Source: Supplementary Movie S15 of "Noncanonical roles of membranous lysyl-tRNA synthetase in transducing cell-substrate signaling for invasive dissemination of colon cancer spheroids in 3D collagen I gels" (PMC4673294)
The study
The authors embed spheroids of human colon cancer cells in 3D collagen I gels (2 mg/ml), film them, and test what KRS and ERK1/2 signalling do in cell behaviour there.

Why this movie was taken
It belongs to the drug-treatment series. Parental SW620 spheroids are filmed with U0126 (50 µM), a MEK inhibitor that lowers ERK1/2 activity, mixed in at embedding. Single grey-scale panel; no fluorescent marker is stated. Imaging began 3 h after embedding. The printed clock runs from 00:00 to 001:03:29, read as days:hours:minutes (about 27.5 h). The legend's frame timing ("every minute for 30 min") does not fit this clock, so the interval is uncertain. Scale bar 40 µm.

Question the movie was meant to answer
With the inhibitor present, do the spheroids and the cells at their edges change over time, and do any cells move into the surrounding gel?

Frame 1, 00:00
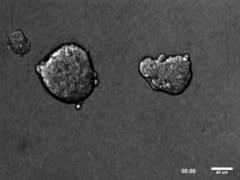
SW620 cells, a line derived from a colon cancer lymph-node metastasis, are held together here as compact spheroids inside a collagen I gel. Cell–cell adhesion and cortical tension keep such clusters rounded. To leave, a rim cell must loosen from its neighbours, grip collagen fibres through integrins and push out actin-driven protrusions. In many cell types, ERK1/2 promotes this switch by driving focal adhesion turnover, protease expression and loss of epithelial character (PMC9573968). U0126 blocks MEK, the kinase that activates ERK1/2, so the experiment asks whether spheroids with dampened ERK signalling stay together or still shed cells into the gel.

Three hours after embedding, the cells remain in closed aggregates. The larger spheroid, roughly 110–120 µm across, has a largely smooth, continuous margin, as expected if its rim cells are tightly cohesive. The smaller one, about 105 by 75 µm, is lobed, with a rounded lobe on one flank, perhaps from two clusters joining before embedding. Small round bodies sit on both surfaces, and one lies just off the larger spheroid; they are probably loosely attached cells, blebs or dying fragments, since none is elongated like an invading cell. A third, ragged cluster nearby may be damaged or out of focus. No protrusions into the gel are resolved, though thin ones could be missed without a label.

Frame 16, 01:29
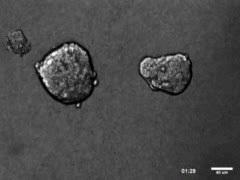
The smaller spheroid is rounding up rather than shedding cells. Over about an hour and a half, the cleft between its side lobe and main body becomes shallower, and the small round body in that cleft sinks into the contour step by step until the upper margin is nearly continuous. The bead on its upper free corner flattens against the rim as well. This fits cohesive cells rearranging to enlarge their contacts with each other, driven by adhesion and cortical tension, much as two droplets merge. The round body may have been drawn in or may have slid over the surface out of view; a small round feature that appears on the spheroid face by 00:59 could be the same cell, but I can't trace it.

The larger spheroid keeps its size and closed margin. Its flank bump shrinks to a small point, too short to call an invasive protrusion, and the body just off its lower rim moves about 2 µm inward until it touches the surface. Loose bodies are therefore joining the clusters rather than leaving them, and none has entered the collagen. Without an untreated comparison here, that can't yet be credited to MEK inhibition.

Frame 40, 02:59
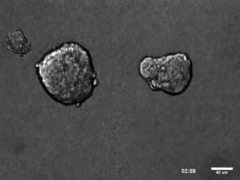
The rim of the larger spheroid is tightening while the smaller spheroid's rounding stalls. On the larger one, the pointed corner on the flank facing the ragged cluster draws in by about 01:59, leaving a smoother margin with a small round bead perched outside it. A cell gripping and pulling on collagen would be expected to lengthen outward, so this bead is more likely a bleb, a fragment or a weakly attached cell, left outside as cohesive neighbours close ranks under cortical tension. The body at the lower rim also settles slightly closer to the surface.

The smaller spheroid keeps its side lobe and a shallow dip between lobe and main body, so the earlier merging has slowed well short of a sphere. Established junctions or confinement by the gel could explain that. The round feature on its face stays put. No cell enters the gel; this fits low ERK activity but doesn't demonstrate it.

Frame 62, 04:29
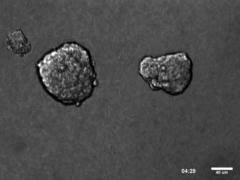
Both spheroids remain cohesive, with only small local adjustments at their surfaces. On the larger one, the bead outside the flank facing the ragged cluster comes to lie nearly flush with the margin by 04:29. That weakens my idea that neighbours had simply left it outside: it may be a still-attached cell being drawn back, or a retracting bleb. The face of this spheroid gradually becomes more granular, perhaps as surface cells bulge individually, although a slight focus shift could do the same.

In the smaller spheroid, the free side opposite the lobe flattens and gains a very shallow dent from about 03:59, probably through uneven cortical tension or minor cell rearrangement. A tiny point also appears on the outer tip of the lobe, the side facing the larger spheroid, from about 03:59; it is only a few micrometres across, so a bleb, a fragment or the edge of a cell beginning to bulge would all fit. Rounding is otherwise stalled. About seven and a half hours after embedding, no rim cell has visibly elongated into the collagen, but slow invasion could still begin later.

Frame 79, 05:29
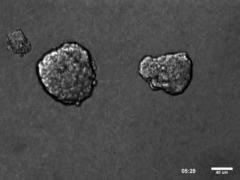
The larger spheroid finishes smoothing the flank that faces the ragged cluster. The bead there, nearly flush at 04:29, is no longer distinct by 04:59, and the margin is continuous at 05:29. Most of the change falls in the first half hour, as does the loss of a round, cell-sized outline just inside that rim. Probably a still-attached cell was pulled in and its neighbours shifted to make room, with cadherin contacts spreading under cortical tension; a retracting bleb would look similar at the edge. Either way, the bead was not the start of invasion.

On the opposite flank, a few tiny beads become clearer along the upper margin by 05:29. They are round and much smaller than a cell, so blebs or shed fragments are likelier than collagen-gripping protrusions.

The smaller spheroid keeps its lobe, and the shallow dent on its free side becomes less obvious, suggesting a passing rearrangement. No cell has entered the gel.

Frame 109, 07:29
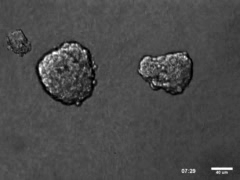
A cell at the lower rim of the smaller spheroid appears to round up in place. A smooth, round body roughly 10 µm across, about the size of one cell, is faint at 06:29, distinct by 06:59 and still there at 07:29, while the margin beside it becomes slightly uneven. Rounding needs a stiffer cortex and weaker grip on neighbours, as in cells entering mitosis or in early apoptosis; a large bleb is also possible. No division or fragmentation is visible, so I can't choose. Lowered ERK activity generally slows entry into the cycle, but cells already past that point can still divide. The point on the outer tip of the lobe also grows a little, now standing a few micrometres out from the margin without sharpening into a spike.

On the larger spheroid, the flank facing the smaller one gains a clearer bead that stands further out by 07:29. It is now larger than the "tiny" beads I described, so a cell being squeezed out is possible alongside a bleb or fragment. It stays round and against the rim, without the elongation of an invading cell. Both spheroids otherwise hold their shape, and no cell has moved into the collagen.

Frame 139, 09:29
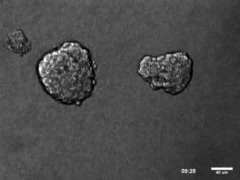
The rounded cell at the lower rim of the smaller spheroid settles back among its neighbours. Its smooth outline is still clear at 07:59, blurs into the rim by 08:29 and is no longer distinct at 09:29. Rounding for roughly 1.5 h and then flattening in place would suit mitosis, but I can't resolve a daughter pair. A retracting bleb or a cell shifting out of focus remains possible. The lack of obvious fragmentation makes apoptosis less likely without excluding it.

As the round outline fades, the adjoining margin changes from angular to a smooth curve. Cohesive cells have probably evened out their contacts under cortical tension, so rounding resumes locally even though the side lobe persists.

On the larger spheroid, the bead facing the smaller one stays small and against the rim, and looks fainter by 09:29. It is not advancing as an invading cell would, and no cell from either spheroid has visibly entered the collagen.

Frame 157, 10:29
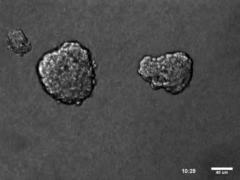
Both spheroids hold together through this hour, about 13.5 h after embedding, and only their surfaces adjust. On the smaller one, the cells at the upper corner away from the side lobe draw into a smoother curve: the small notched bump there at 09:29 is softened by 09:59 and stays so at 10:29. Cortical tension and spreading cell–cell contacts would even out a corner this way, so rounding probably continues locally, while the lobe and the dip beside it persist. No daughter pair has become recognisable at the lower rim, so mitosis remains only one explanation for the earlier rounded cell.

On the larger spheroid, a tiny bead becomes clearer on the lower rim, on the side away from the smaller spheroid, by 10:29. It is much smaller than a cell and probably a bleb or fragment. The older beads keep their places against the rim, which argues against active crawling. No cell has visibly entered the collagen.

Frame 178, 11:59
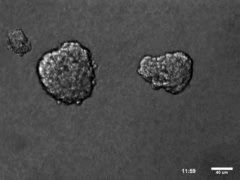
Both spheroids stay cohesive about 15 h after embedding, and the main activity is a small body emerging at the lower rim of the larger one. The tiny bead there, on the side away from the smaller spheroid, stands out more by 10:59 and is a distinct round body by 11:29. It then holds its size and place, still smaller than its older neighbour along the rim. I should correct my earlier emphasis on blebs: in other cells a single bleb usually retracts within minutes, so beads that last for hours are more likely shed fragments, apoptotic bodies or small rounded cells being squeezed out. None lengthens or leaves the rim, so this looks like passive extrusion or shedding rather than crawling.

In the smaller spheroid, a rounded bump on the lower margin beneath the lobe flattens slightly by 11:29, probably through local contact tightening. The lobe and dip persist, and no cell has visibly entered the collagen.

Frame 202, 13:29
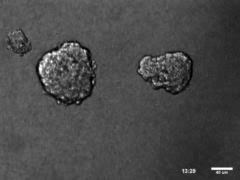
Both spheroids are essentially static over this hour and a half, now about 16.5 h after embedding. The smaller one keeps its lobe, the dip beside it and its free margin, so the cell rearrangement that drove early rounding has slowed to almost nothing. Tension at the surface is probably balanced by established cell–cell contacts and resistance from the gel, although reduced cell motility under the inhibitor would look the same.

On the larger spheroid, the two bodies at the lower rim and the beads facing the smaller spheroid hold their places. Their persistence strengthens the case for extruded cells or fragments rather than blebs, and against crawling. A faint point on the lower flank toward the ragged cluster is too small to identify as a protrusion.

No cell has visibly entered the collagen; the darker gel beyond the smaller spheroid looks like uneven illumination, not matrix remodelling.

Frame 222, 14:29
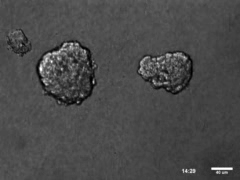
Both spheroids remain cohesive and nearly static, now about 17.5 h after embedding. The most noticeable cellular change is on the larger one: the faint point on its lower flank toward the ragged cluster becomes a slightly clearer, small projection by 14:29. It is much smaller than a cell and barely extends beyond the rim. It could be a short actin-based protrusion testing the collagen, or another shed fragment; only sustained lengthening, or a cell body following it, would favour invasion. The beads facing the smaller spheroid and the two bodies at the lower rim stay against the surface, again without crawling.

The smaller spheroid keeps its lobe and dip. Near its lower tip, the texture shifts slightly inside an unchanged margin, so cells may still be adjusting locally, though a small focus change could look the same. The gel beyond it evens out in brightness without the spheroid moving, supporting uneven illumination as the cause of the earlier darkness. No cell has visibly entered the collagen.

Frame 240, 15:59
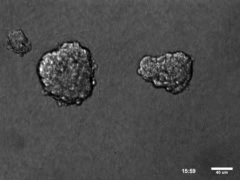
The outer tip of the smaller spheroid's lobe rounds up into a small bulge while the spheroid stays whole, now about 19 h after embedding. The point that had stood there for hours becomes a round, sharply bounded body roughly 8 µm across by 15:29 and keeps that form at 15:59. A small cell squeezed outward under cortical tension, or a large shed fragment, fits its round profile; it does not lengthen toward the larger spheroid as an invading cell would.

Beneath the lobe, a cell-sized patch at the lower margin brightens by 15:29 and the margin outside it flattens, probably as neighbouring cells adjust their contacts. The dark crevices there remain, and they outline a round, cell-sized body on the face that looks much the same at 14:29 and 15:59. Cells still shift locally inside a stable outline, and the lobe and dip persist. A tiny point also emerges on the upper corner of the free side between 15:29 and 15:59; it could be a short protrusion or a shed fragment.

On the larger spheroid, the projection facing the ragged cluster sharpens but doesn't lengthen appreciably, and no cell body follows it, so invasion gains little support. One body at the lower rim looks more angular, perhaps from a shape change or attachment to collagen. No cell has visibly entered the gel.

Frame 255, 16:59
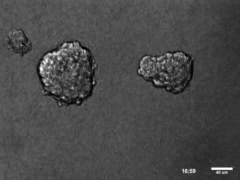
The side lobe of the smaller spheroid becomes more distinct instead of merging further, now about 20 h after embedding. Its outline looks rounder by 16:29, and a curved boundary separates it from the main body at 16:59. The lobe's cells may be tightening around their own cluster, with stronger contacts inside the lobe than across the junction; a slight focus shift could also sharpen that boundary. The round bulge on the lobe's outer tip stays attached and keeps its size, so its cell or fragment is neither retracting nor crawling.

The dark crevices beneath the lobe stay open and still outline a round, cell-sized body on the face, so neighbouring cells have not closed over it. The bright patch on the margin below draws toward the lobe side, consistent with small local cell adjustments.

The point on this spheroid's upper corner persists without clear lengthening. On the larger spheroid, the projection facing the ragged cluster and the rim bodies also stay put, which favours shed material or stalled protrusions over crawling. No cell has visibly entered the collagen.

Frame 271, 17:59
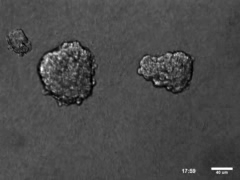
A cell on the lower margin of the smaller spheroid, beneath the side lobe, draws together into a compact body while the cluster stays whole, now about 21 h after embedding. The broad bright patch there contracts by 17:29 into a single cell-sized bright body, still present at 17:59, and the margin beside it becomes slightly more stepped. A cell rounding against its neighbours, with a stiffer cortex and looser contacts, would look like this; so would one bulging into focus.

Just inside, the round, cell-sized outline on the face becomes a little clearer. It has kept its place for several hours without visible division or fragmentation, so a bulging surface cell fits better than a brief mitotic rounding. The lobe's lower boundary and the bulge on its outer tip both persist, so the lobe still holds together as its own cluster.

The point on this spheroid's upper corner doesn't lengthen, and the larger spheroid's projection and rim bodies stay in place. After so many hours, stalled protrusions or shed material remain likelier than crawling, and no cell has visibly entered the collagen.

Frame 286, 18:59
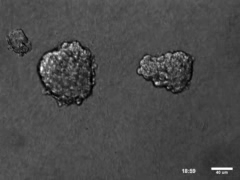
Surface cells on the larger spheroid shift or bulge slightly while the cluster stays closed, now about 22 h after embedding. Its face becomes more coarsely mottled by 18:29 and remains so at 18:59, and a rounded outline in its upper crown becomes a little clearer. Individual cells may be rounding against their neighbours, but a small focus shift could explain both changes.

On the flank facing the smaller spheroid, small beads appear between the two older ones by 18:29, making a short row along the rim. They are much smaller than a cell and none elongates, so continued shedding of fragments or extrusion of dying material is likelier than invasion. The projection toward the ragged cluster and the lower-rim bodies barely move.

In the smaller spheroid, the round outline beneath the lobe persists for another hour without visible division or fragmentation. That favours a bulging cell over a brief mitotic rounding, though neither is proven. No cell has visibly entered the collagen.

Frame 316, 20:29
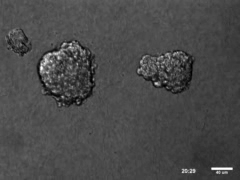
A cell beneath the side lobe of the smaller spheroid slowly loses its rounded profile while the cluster stays whole, now about 23.5 h after embedding. Its outline is still visible at 19:29, fainter at 19:59 and hardly distinct at 20:29, so the cell has probably spread back against its neighbours or moved out of focus. Because the outline had lasted for several hours in one place, mitotic rounding is unlikely, and no daughter pair can be made out; a bulging surface cell that settles back fits better.

Just below, the bright cell-sized bulge at the margin becomes more sharply set off by a notch at 20:29. Its contacts may be loosening locally, but it stays attached and doesn't elongate.

On the larger spheroid, the projection toward the ragged cluster looks more like a bead than a lengthening protrusion, which favours shed or extruded material. Tiny specks above that spheroid are too small to be escaped cells. No cell has visibly entered the collagen.

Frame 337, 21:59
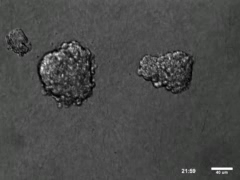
A cell-sized bulge on the lower margin of the smaller spheroid, beneath the lobe, changes internally while staying attached, now about 25 h after embedding. Its single bright patch at 20:29 becomes two by 21:29, with a thin dark line between them that persists at 21:59. A rounded cell may have divided, or two overlapping cells may have shifted apart; an apoptotic cell breaking up could look similar. The bulge doesn't lengthen or advance, so local contact loosening has not become invasion.

At the upper corner of the free side, the small bead clear at 20:59 becomes less distinct by 21:29 and ends as a short point against the rim. A retracting protrusion or a fragment leaving focus fits better than a cell extending into collagen.

On the larger spheroid, the lower-rim body that had looked angular now appears rounder, weakening my suggestion of attachment to collagen. No cell has visibly entered the gel.

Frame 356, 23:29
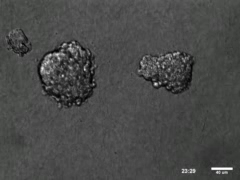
The cell-sized bulge beneath the lobe of the smaller spheroid separates further into two unequal bodies while remaining attached, now about 26.5 h after embedding. One bright patch becomes compact and round by 23:29; the smaller, dimmer one persists beside it, with the distance between them growing from about 8 to 9–10 µm. Two overlapping cells sliding apart would fit this, and so would the unequal products of a division or of a dying cell breaking up. Neither body elongates into the collagen.

On the larger spheroid, cells just inside the flank facing the smaller spheroid shift late in the interval. A curved bright patch appears there between 22:59 and 23:29, and the adjoining rim looks less even, probably because a surface cell rounds or loosens from its neighbours; a local focus change could also contribute. The lower-rim bodies stay against the surface. Contacts still change locally after more than a day, but no cell has visibly entered the gel.

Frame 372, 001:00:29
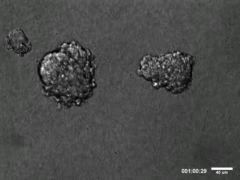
The larger spheroid's lower rim becomes a more crowded fringe while the cluster stays whole, now about 27.5 h after embedding. By 001:00:29 a dark crease sets the lower-rim cells and bodies apart from the rounded main face, and the middle of the small bodies there is less distinct from its surroundings. Surface cells may be loosening from the core while staying attached to each other, or dying material may be collecting at the edge; a small focus change could deepen the crease too. Nothing in the fringe elongates into collagen.

On the flank facing the smaller spheroid, the curved bright patch opens by 23:59 into an angular outline about 13 µm across that reaches the rim, and its rim corner brightens by 001:00:29. This is the size of one cell, so a surface cell bulging outward gains support, although it remains wedged among its neighbours.

On the smaller spheroid, the main body of the bulge beneath the lobe loses its compact, round profile by 23:59 and ends uneven, with its smaller partner dimmer but still beside it. Division, death and overlapping cells all remain possible. No cell has visibly entered the gel.

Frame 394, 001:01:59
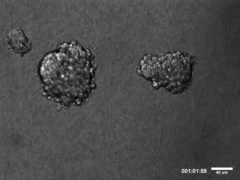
Rim cells or fragments on the larger spheroid become separate from one another, one after the next, while the cluster stays whole, now about 29 h after embedding. At its lower flank toward the ragged cluster, one small, round bead stands out of the crowded fringe by 001:00:59, a second by 001:01:29 and a third by 001:01:59. The crease above them looks less continuous, so my suggestion that a whole layer was loosening from the core weakens; individual cells rounding or being extruded, or apoptotic material collecting there, fits better. None of the beads elongates. The face also becomes more coarsely mottled, and a focus change could contribute to both effects.

In the smaller spheroid, the bulge beneath the lobe stays attached, and its main bright patch dims and splits into two points about 5 µm apart by 001:01:59. That is small for a pair of daughter cells and leans toward a dying cell breaking up, though surface relief could look similar. The point on the upper free corner may reach out by a few micrometres, possibly a short protrusion, but no cell body follows. A tiny new speck above this spheroid is far smaller than a cell. No cell has visibly entered the collagen.

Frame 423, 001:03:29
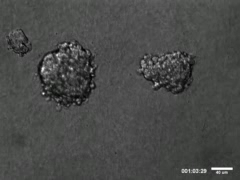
A cell at the lower free flank of the smaller spheroid, away from the lobe, probably begins to bulge outward, now about 30.5 h after embedding. A pale, smooth, roughly cell-sized contour begins to show around 001:02:29, is clear by 001:02:59 and persists at 001:03:29. A swelling or loosening cell, or a large bleb on a dying one, would fit its rounded, low-contrast profile better than a cell elongating into collagen. At the upper corner, a rounded body becomes clearer beneath the short point, which doesn't lengthen further. The bulge beneath the lobe ends as a cluster of small bright points, as a fragmenting cell would, and the lobe's surface cells look more individually rounded, though focus could contribute.

On the larger spheroid, the crease above the lower fringe darkens again by 001:03:29, so I discounted loosening of a surface layer too quickly; neither that nor a focus effect is excluded. The rim beads remain attached or close by.

Surface contacts keep changing, but no cell has visibly entered the gel. In what is probably the untreated SW620 movie of this study, elongated cells and long protrusions stand out from the spheroid well before this time. That fits a need for ERK signalling in invasion without proving it, since the drug's effect on ERK isn't seen here.

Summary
SW620 cells form cohesive spheroids whose shape reflects a balance between cell–cell adhesion, cortical tension and grip on the surrounding collagen. U0126 should lower ERK1/2 activity, though no reporter confirms this here.

Early on, the clusters tightened. Between 00:00 and 02:59 the smaller spheroid took in surface bodies and its cleft became shallower, then rounding stalled with the lobe still present. A loose body beside the larger spheroid moved in to touch its rim, and the flank toward the ragged cluster was smooth by about 05:29. That flank bulged outward by roughly 10 µm, mostly in the first few hours, then receded by about 3 µm late.

The longer trend runs the other way, and my interval notes understated it. Margins that were mostly smooth at 00:00 were uneven by 14:29, beaded by 20:29 and studded with small round bodies at 001:03:29, especially along the larger spheroid's lower rim. The smaller spheroid's lobe also grew a round bulge of about 8 µm at its tip by 15:29, and a marginal cell beneath the lobe became a cluster of bright points late on. Surface cells were probably rounding, loosening or dying. Neither core broke apart, and no cell elongated into the gel.

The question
The spheroids and their edges do change: 00:00, 14:29, 20:29 and 001:03:29 show compact clusters gaining rough, beaded margins. No cell visibly migrates into the collagen. Some bodies at 001:03:29 approach cell size and one or two may sit just off the larger spheroid's lower rim, but they stay round and close by, so extrusion or shedding fits better than crawling. A short point on the smaller spheroid's upper corner has no cell body following it.

Other movies of the study sharpen this. In what is probably the SW620 control, protrusions project by about 16:30 and spindle-shaped cells lie at the rim by 21:00, with protrusions reaching tens of micrometres by 27 h. In what is probably the SW620 movie with the KRS inhibitor, pointed protrusions form from about 20 h and lengthen later. The spheroids here show neither by 27.5 h. This supports blocked or delayed dissemination, but each movie shows only a few spheroids, there is no ERK readout, thin protrusions may be missed, this recording stops earlier than those two, and every movie's identity is inferred from file order.

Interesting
1. Rim cells lose their smooth arrangement without invading. Loosened junctions, apoptosis or blocked dissemination could each produce this. The probable control carries round surface cells from its first frame, so beads alone do not show drug damage. In mouse ovarian cancer cells with oncogenic KRAS, a MEK inhibitor suppresses spheroid formation (PMC6278087), which makes weaker cohesion plausible here. I am confident of the roughening, because it builds over many hours, but unsure of its cause. E-cadherin and cleaved caspase-3 imaging, with a vehicle control, would separate them.

2. Neither spheroid clearly grows in 27.5 h. The larger stays about 110 by 120 µm and gains only some 5–10% in outline area, partly from its fringe; the smaller stays about 105 by 80 µm. Over a similar time, the probable control gains roughly 45% and a spheroid in the probable KRS-inhibitor movie about 35%, though spreading adds to both. Doubling the volume would widen a spheroid by about a quarter. MEK inhibition commonly slows proliferation, but cell loss or gel confinement could also explain this. I am moderately confident, given only one plane. EdU labelling and 3D volume measurements would test it.

3. Beads gather unevenly: the larger spheroid's lower rim and the flank facing its neighbour are studded, while its upper flank toward the ragged cluster stays smoother. Local differences in collagen, adhesion or cell health are guesses, and optics may contribute. My confidence is low. Confocal stacks with collagen reflection, integrin staining and a viability dye across many spheroids would help.

